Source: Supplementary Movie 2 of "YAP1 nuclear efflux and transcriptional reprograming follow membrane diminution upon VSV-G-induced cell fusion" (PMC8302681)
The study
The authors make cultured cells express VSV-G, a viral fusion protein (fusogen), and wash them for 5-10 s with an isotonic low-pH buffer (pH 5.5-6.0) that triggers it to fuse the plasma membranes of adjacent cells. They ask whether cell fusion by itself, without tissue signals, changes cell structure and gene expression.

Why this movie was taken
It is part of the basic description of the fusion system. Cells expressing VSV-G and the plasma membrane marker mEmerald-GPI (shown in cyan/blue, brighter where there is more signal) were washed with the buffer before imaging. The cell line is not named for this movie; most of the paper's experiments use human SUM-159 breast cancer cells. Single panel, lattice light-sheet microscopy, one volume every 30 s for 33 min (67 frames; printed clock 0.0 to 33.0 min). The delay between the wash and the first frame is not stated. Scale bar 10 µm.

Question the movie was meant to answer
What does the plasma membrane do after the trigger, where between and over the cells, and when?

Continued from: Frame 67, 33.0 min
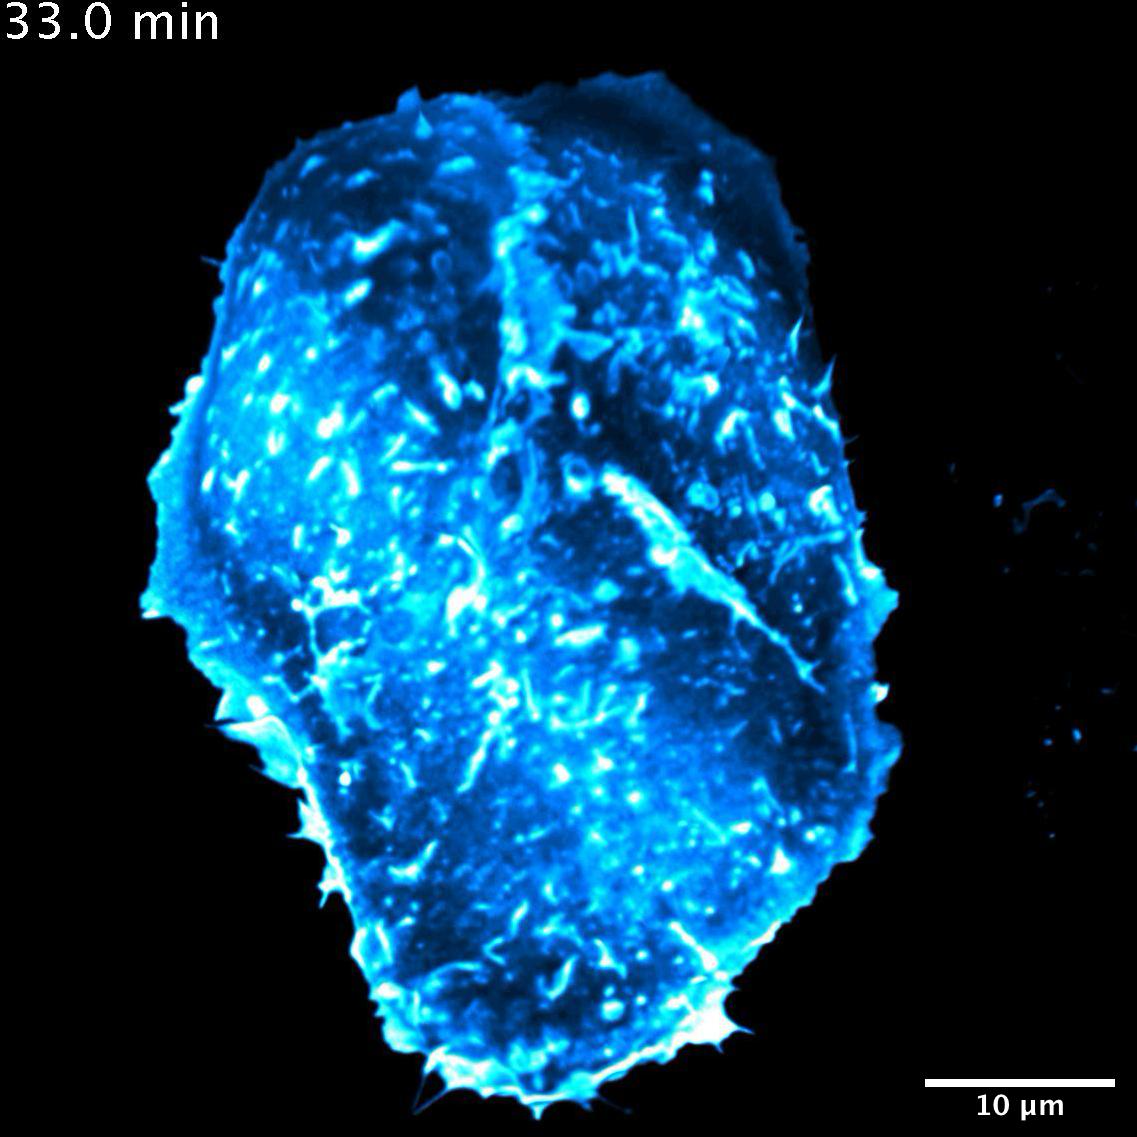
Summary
VSV-G refolds in acid and pulls touching plasma membranes together until pores open; growing pores consume the double membrane between cells. mEmerald-GPI shows where that membrane lies. At 0.0 min three cells are separated by complete contacts. The study's companion side view of these cells shows the left-lower septum parting in its lower half from about 4.0 min, under a roof that still looks divided from above. The step in signal at this boundary then fades; the line is untraceable over most of its length by about 11.5 min, and the last hanging flap joins the roof by about 15 min. A second septum, probably the upper seam, leaves the floor by about 9 min and shortens upward to the end. The contact between the upper right and lower cells becomes a flat band, gains a gap at its inner end by 7.5 min, breaks near its outer end at 8.5-9 min, and from 16.0 min is an isolated strip that slowly narrows. Meanwhile free edges ruffle and retract, probably through actin and myosin, and folds grow on all three upper surfaces.

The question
Largely answered. Between cells, the double membrane opens from below or within the contact, then retreats as a free edge toward the roof: within about 4-15 min for the left-lower contact, and incompletely by 33.0 min for the other two. Over the cells, puncta give way to larger folds mainly between 12 and 21 min, while free margins remodel throughout. Growing fusion pores fit the side view much better than lost overlap, which would leave two walls. However, the top view alone hides the openings, the side view samples single sections whose positions I inferred from matching margin movements (firm for left-lower, moderate for the upper seam), the wash delay is unknown, and there is no cytoplasmic marker here. In the study's movie of other, dye-filled cells, dye enters several neighbours within the first few minutes, so early pores are plausible.

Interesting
The flat bands that look like stable walls from above are probably curtains hanging from the roof. I am fairly sure for the contact cut by the side view and less sure for the upper right-lower strip, which persists from 16.0 to 33.0 min with both ends free. Adhesions or cortex could hold it; imaging cadherin, actin and a cytosolic dye in three dimensions, then depolymerising actin, would test this.

Folds enlarge on all three cells after the first septum has opened, and the first ridges rise beside it. Fusion might release excess membrane or lower tension, but acid or light could also provoke ruffling. Compare washed cells carrying a fusion-dead VSV-G, measuring tension and dextran uptake.

The left-lower contact clears well before its neighbours. Local VSV-G density, the broad overlap at its base or weaker adhesion could set the order; with one cluster, this is speculative. Tagged VSV-G and junction markers across many clusters would show what predicts which contact clears first.

